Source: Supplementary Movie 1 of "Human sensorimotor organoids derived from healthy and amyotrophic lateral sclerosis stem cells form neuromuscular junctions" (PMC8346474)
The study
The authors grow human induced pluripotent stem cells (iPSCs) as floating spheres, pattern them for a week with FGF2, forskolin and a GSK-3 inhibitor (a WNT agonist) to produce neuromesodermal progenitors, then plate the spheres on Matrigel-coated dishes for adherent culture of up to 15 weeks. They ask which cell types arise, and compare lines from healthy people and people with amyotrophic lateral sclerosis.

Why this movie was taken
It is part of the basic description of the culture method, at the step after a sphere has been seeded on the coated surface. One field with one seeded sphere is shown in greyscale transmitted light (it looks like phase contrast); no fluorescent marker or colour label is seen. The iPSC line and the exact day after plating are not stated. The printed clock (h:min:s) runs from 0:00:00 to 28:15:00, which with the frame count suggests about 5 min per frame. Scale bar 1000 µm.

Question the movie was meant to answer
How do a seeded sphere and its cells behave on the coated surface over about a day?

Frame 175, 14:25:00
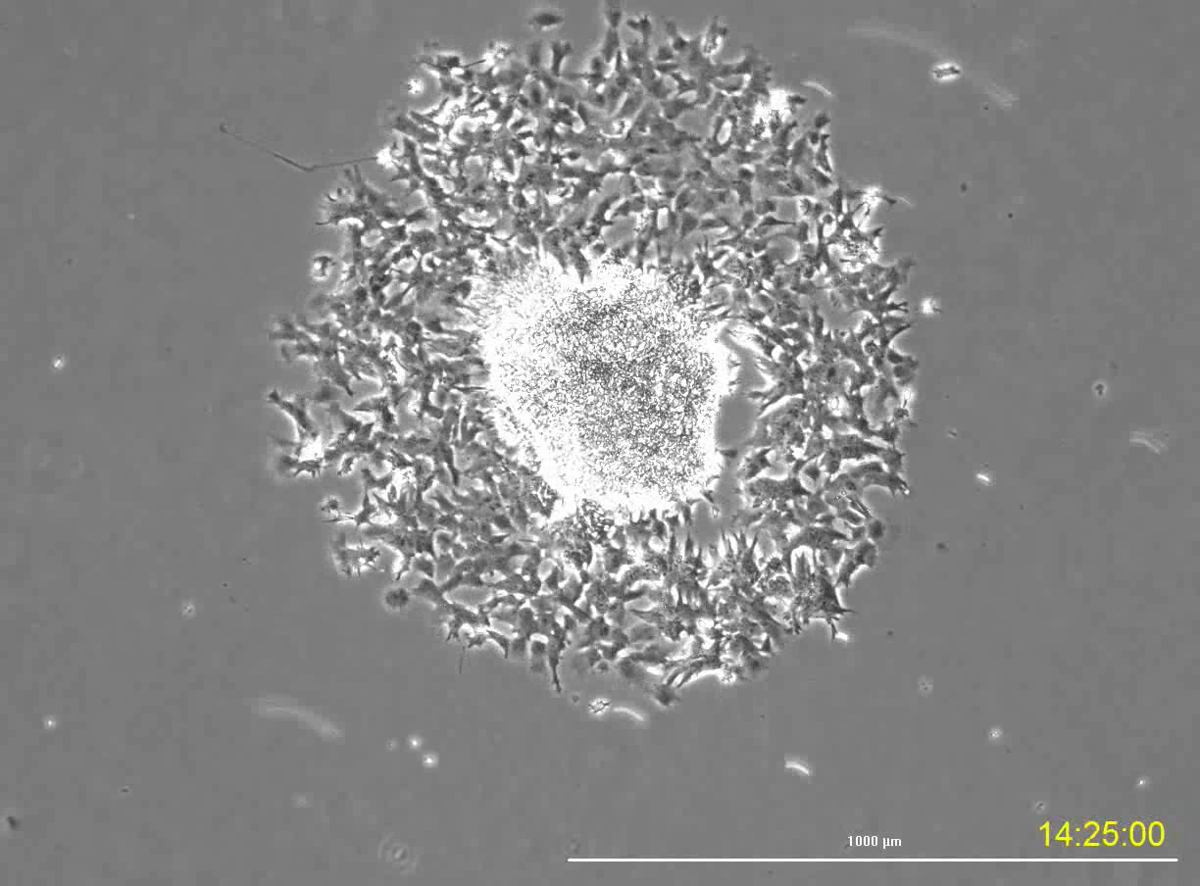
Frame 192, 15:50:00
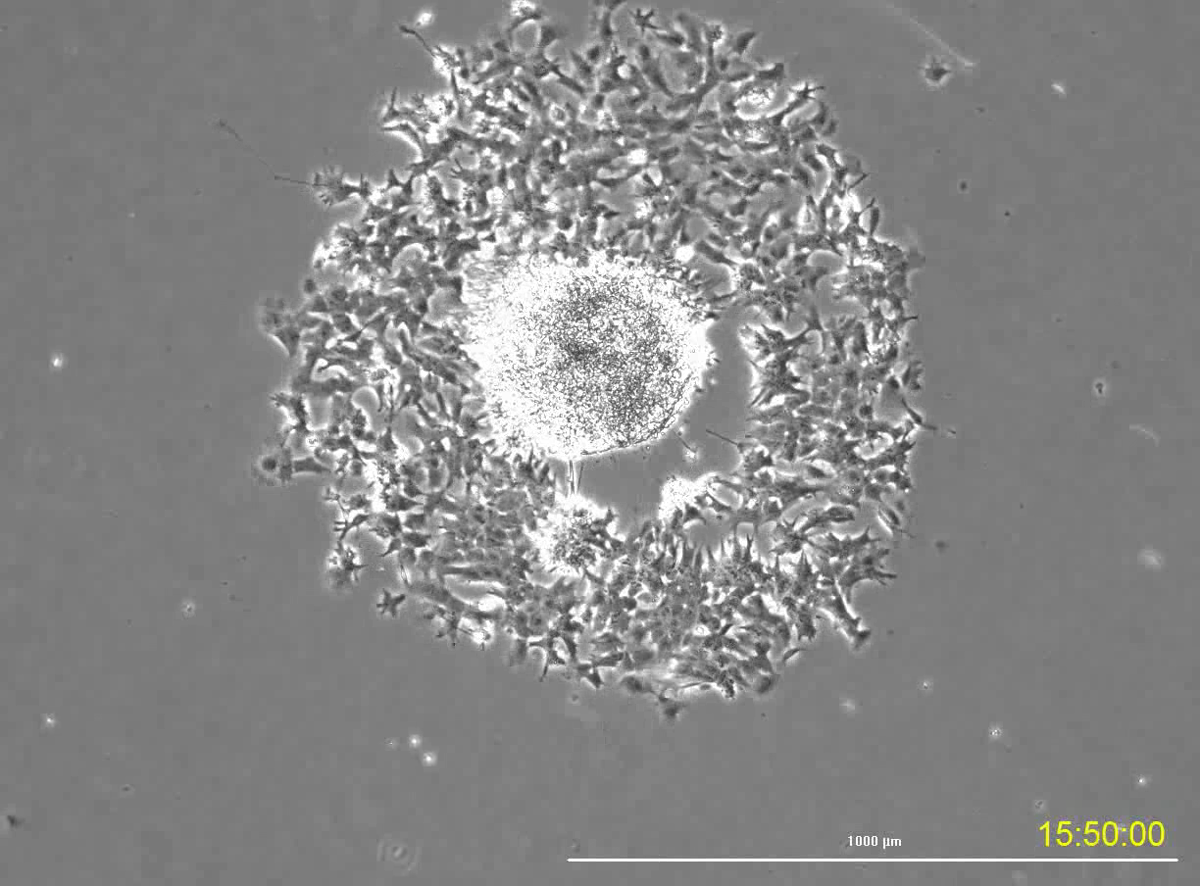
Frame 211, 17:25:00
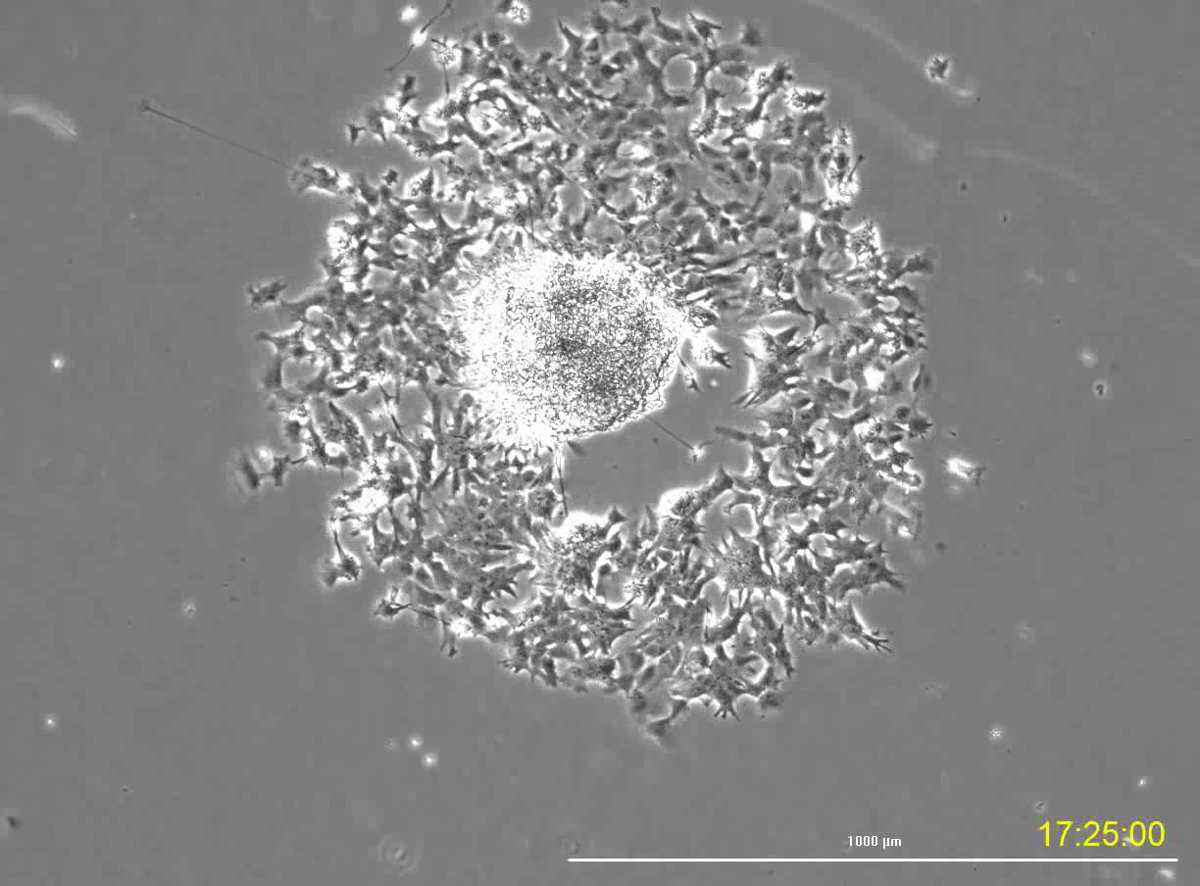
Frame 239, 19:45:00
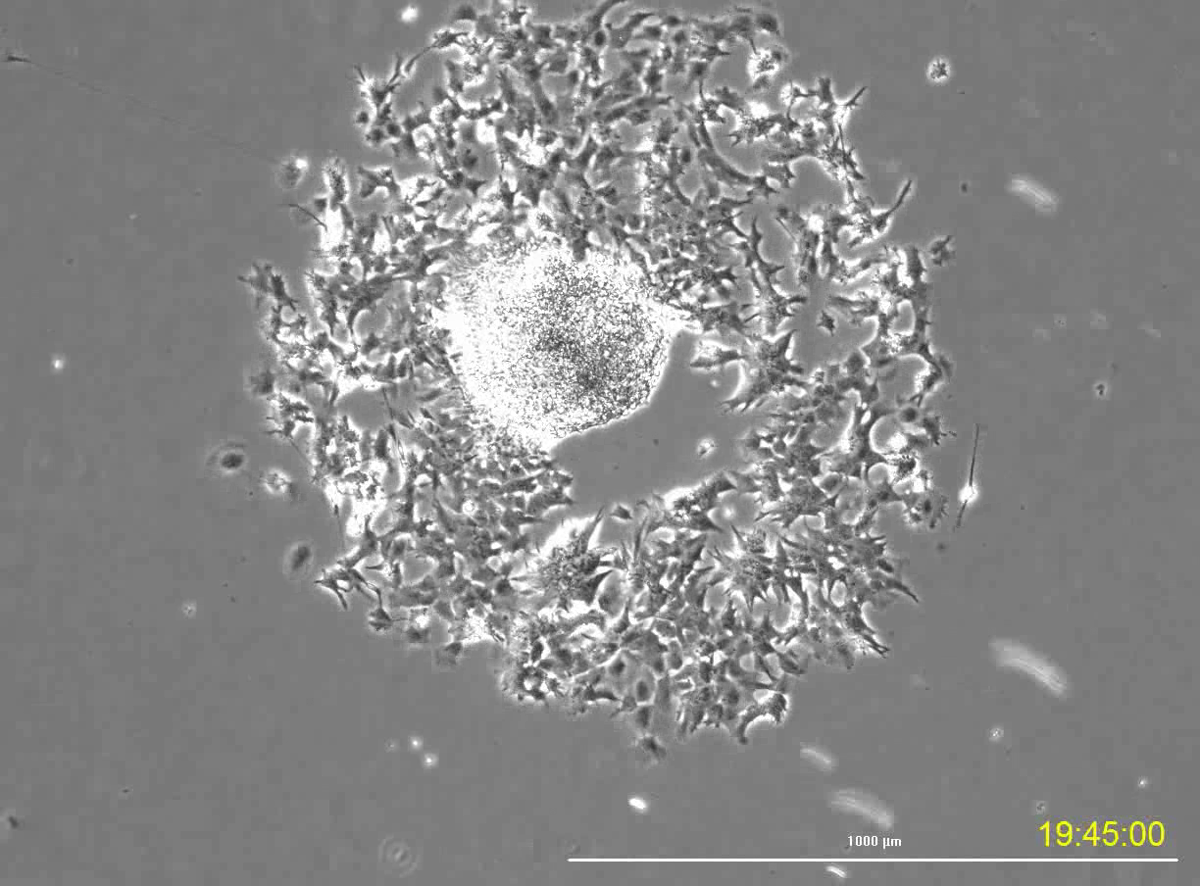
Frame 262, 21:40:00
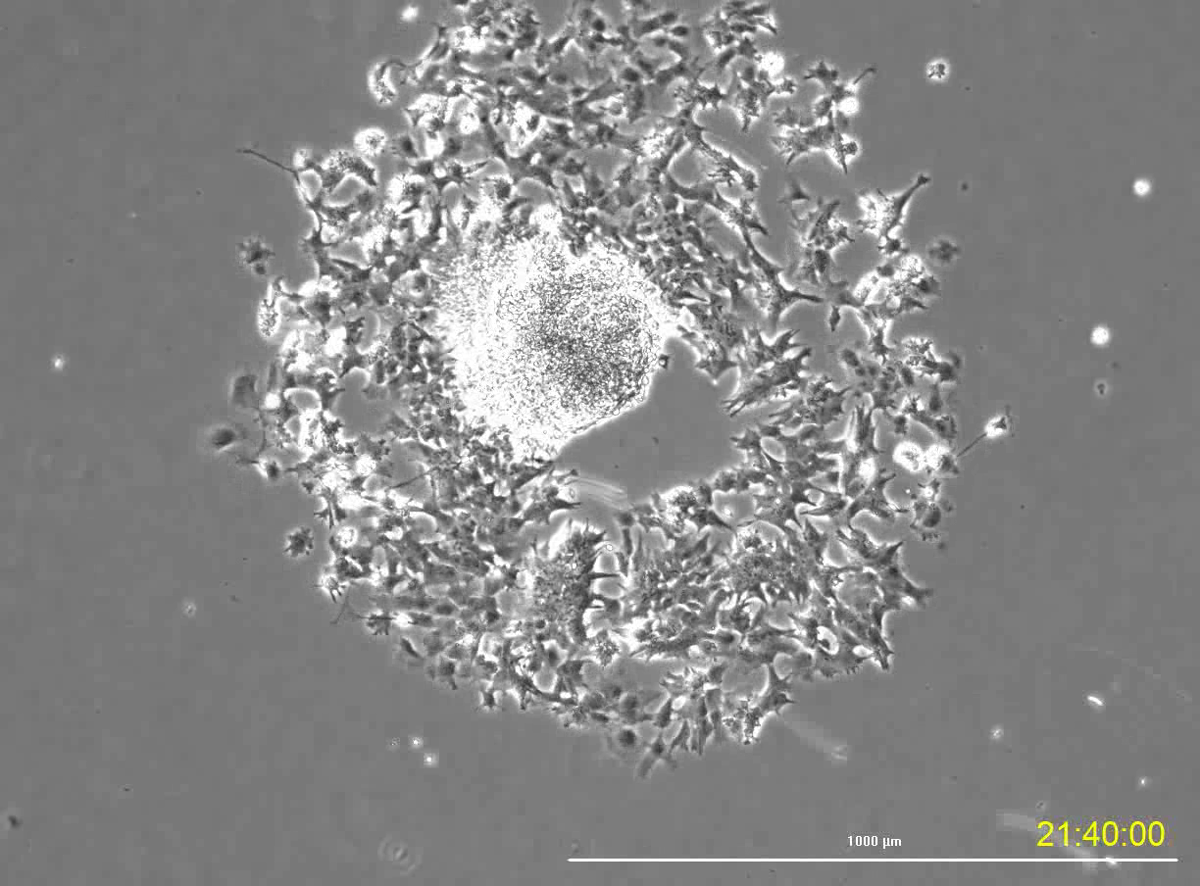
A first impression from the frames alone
The gap stays bare for over 12 h although cells border it on both sides and the outer halo still colonises fresh substrate. Seen: after the core tears away (about 14:25-15:50), its free edge stays smooth and sends out cells only at the upper corner. Halo cells facing the gap stay spiky but do not cross it, and the gap slightly enlarges. Over the same hours outer-rim cells advance onto bare coating. Known: a free edge next to bare matrix normally promotes migration into it. Inference: when both sides fail, core cohesion alone is not enough as an explanation. The gap floor may be altered (Matrigel peeled off or remodelled under the core), or halo cells may be polarised outward and unable to turn back. The small fan that crossed at the upper corner shows that at least the border of the gap can support cells.

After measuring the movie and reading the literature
Torn gap fills slower than the outer rim
In one movie, the central clump of a stem-cell sphere tore away from its spreading cells and left a patch of dish that stayed mostly empty for 12 hours, while the outer edge of the same cells kept advancing; why is not shown.

What cannot be answered comes first: the movie does not show the matrix, holds one lasting torn gap, and no other movie of the paper shows a seeded sphere (a check and the movie descriptions). Any cause is therefore inference.

What is seen: a sphere has spread a halo of loose, spiky cells. At about 14-16 h the core tears free on the lower right and bares a patch about 200 µm across, almost all of it ground the core had covered. Twelve hours later 72% of that floor is bare, and the gap has grown. Dust stays fixed and no thin cells are hidden. Meanwhile the outer rim beyond the gap advances 8-13 µm/h.

I asked whether the gap is slow compared with other edges of the same halo. In two separate windows of 5.75 h, 32% and then 12% of the band along the gap's halo side was covered. None of 26 and none of 24 rim sectors was as slow. Of nine holes off the core footprint that could be followed for 6 h, all nine refilled by more than half.

Several results cut against a simple barrier. Four of 17 halo-side segments of the gap filled as fast as slow parts of the rim. Cells occupied 40% of the floor for at least an hour and mostly stayed: only 13% was covered and then bare again. Coverage falls smoothly with depth, as slow invasion from the edges would give. A cluster and a single cell attach to or cross the floor, leaving both ends of the torn edge. The nine holes were 8-12 times smaller than the gap; the one large hole was still 63% bare at 3 h against 75% for the gap, although its enlarged versions later filled further. Smaller gaps beside the core closed within about 5 h at the start.

So the first reader is right that the gap fills unusually slowly, and that core cohesion cannot explain the halo side. It is wrong that both sides simply fail and that only the upper corner sends out cells. A patchily altered floor is my leading account at about 0.35, with outward-biased cells (0.30; tissue drifts away from the gap) and size or geometry (0.20) close behind.

The parts of the paper I checked do not mention the tear. Fronts stalling at 200 µm non-adhesive gaps are published (PMC4309897). What remains is a single descriptive example. Labelled laminin in the gap, and repeated spheres, would decide.

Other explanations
1. Outward polarity or contact-driven dispersal of the halo, about 0.30. For: halo between gap and rim drifts away from the gap, about 0-5 µm/h near it and 2-5 µm/h further out (known shifts recovered), and this alone could make rim fast and gap slow. Against: off-footprint inner holes refill. But those holes are small, and were opened by moving cells, so they favour turnover.
2. Gap size and geometry, about 0.20. For: the one large off-footprint hole differs little from the gap at 3 h (63% against 75% bare). Against: its enlarged versions fell to 32-36% bare at 4-5 h, and margin bands reduce the effect of size. One site only.
3. Core cohesion or contraction. Likely (about 0.8) for the core side; cannot explain the halo side.
4. Ageing, thinning or light damage as main cause, about 0.10. For: gaps closed early but not late; the halo loosens. Against: the rim still fills late (0.30-1.00).
5. Imaging artefact, under 0.03.
The remainder, about 0.05, is unassigned.

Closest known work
PMC4309897 (opened by keyword), nearest: keratinocyte fronts around engineered non-adhesive gaps; 100 µm close, about 80% of 150 µm close only partly, at 200 µm the front barely advances. Same: a gap of about 200 µm whose border mostly stalls. Differs: engineered floor and cohesive epithelium; here a loose halo, a floor of unknown adhesiveness, partial invasion. It also describes cells that surround but never invade non-adherent islands (cited work, not opened).
PMC11285874 (opened by keyword): aggregates on micropatterns; protrusions past the adhesive edge retract; introduction cites dewetting. Same: core plus spread layer. Differs: outer adhesive limit, no inner tear.
Listed only, not opened: PMC4761371 and PMC5536867 on contact inhibition of locomotion; PMC3184095 on cohesion opposing dispersal.
Left as new: a descriptive, single example in which a sphere's own core tears and its former footprint fills more slowly than the outer rim.

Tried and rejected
Rejected as causes of the effect: drift, repeated frames 45-47, hidden flat cells, threshold choice, saturated pixels read as bare.
Rejected measurements: first core mask, C-shaped; early footprint '0% bare', which mask wobble and drift can produce; first early-gap area trace, which mixed in other spaces.
Rejected claims of my first draft: that cells enter but do not hold the floor (only 13% of it); that holes refill 4-5 times more often as a clean control (overlapping windows, small holes, selection). Replaced by counts of distinct holes and rim sectors.
Not possible: replicate spheres, matrix imaging, a last search on culture peeling (searches used up).

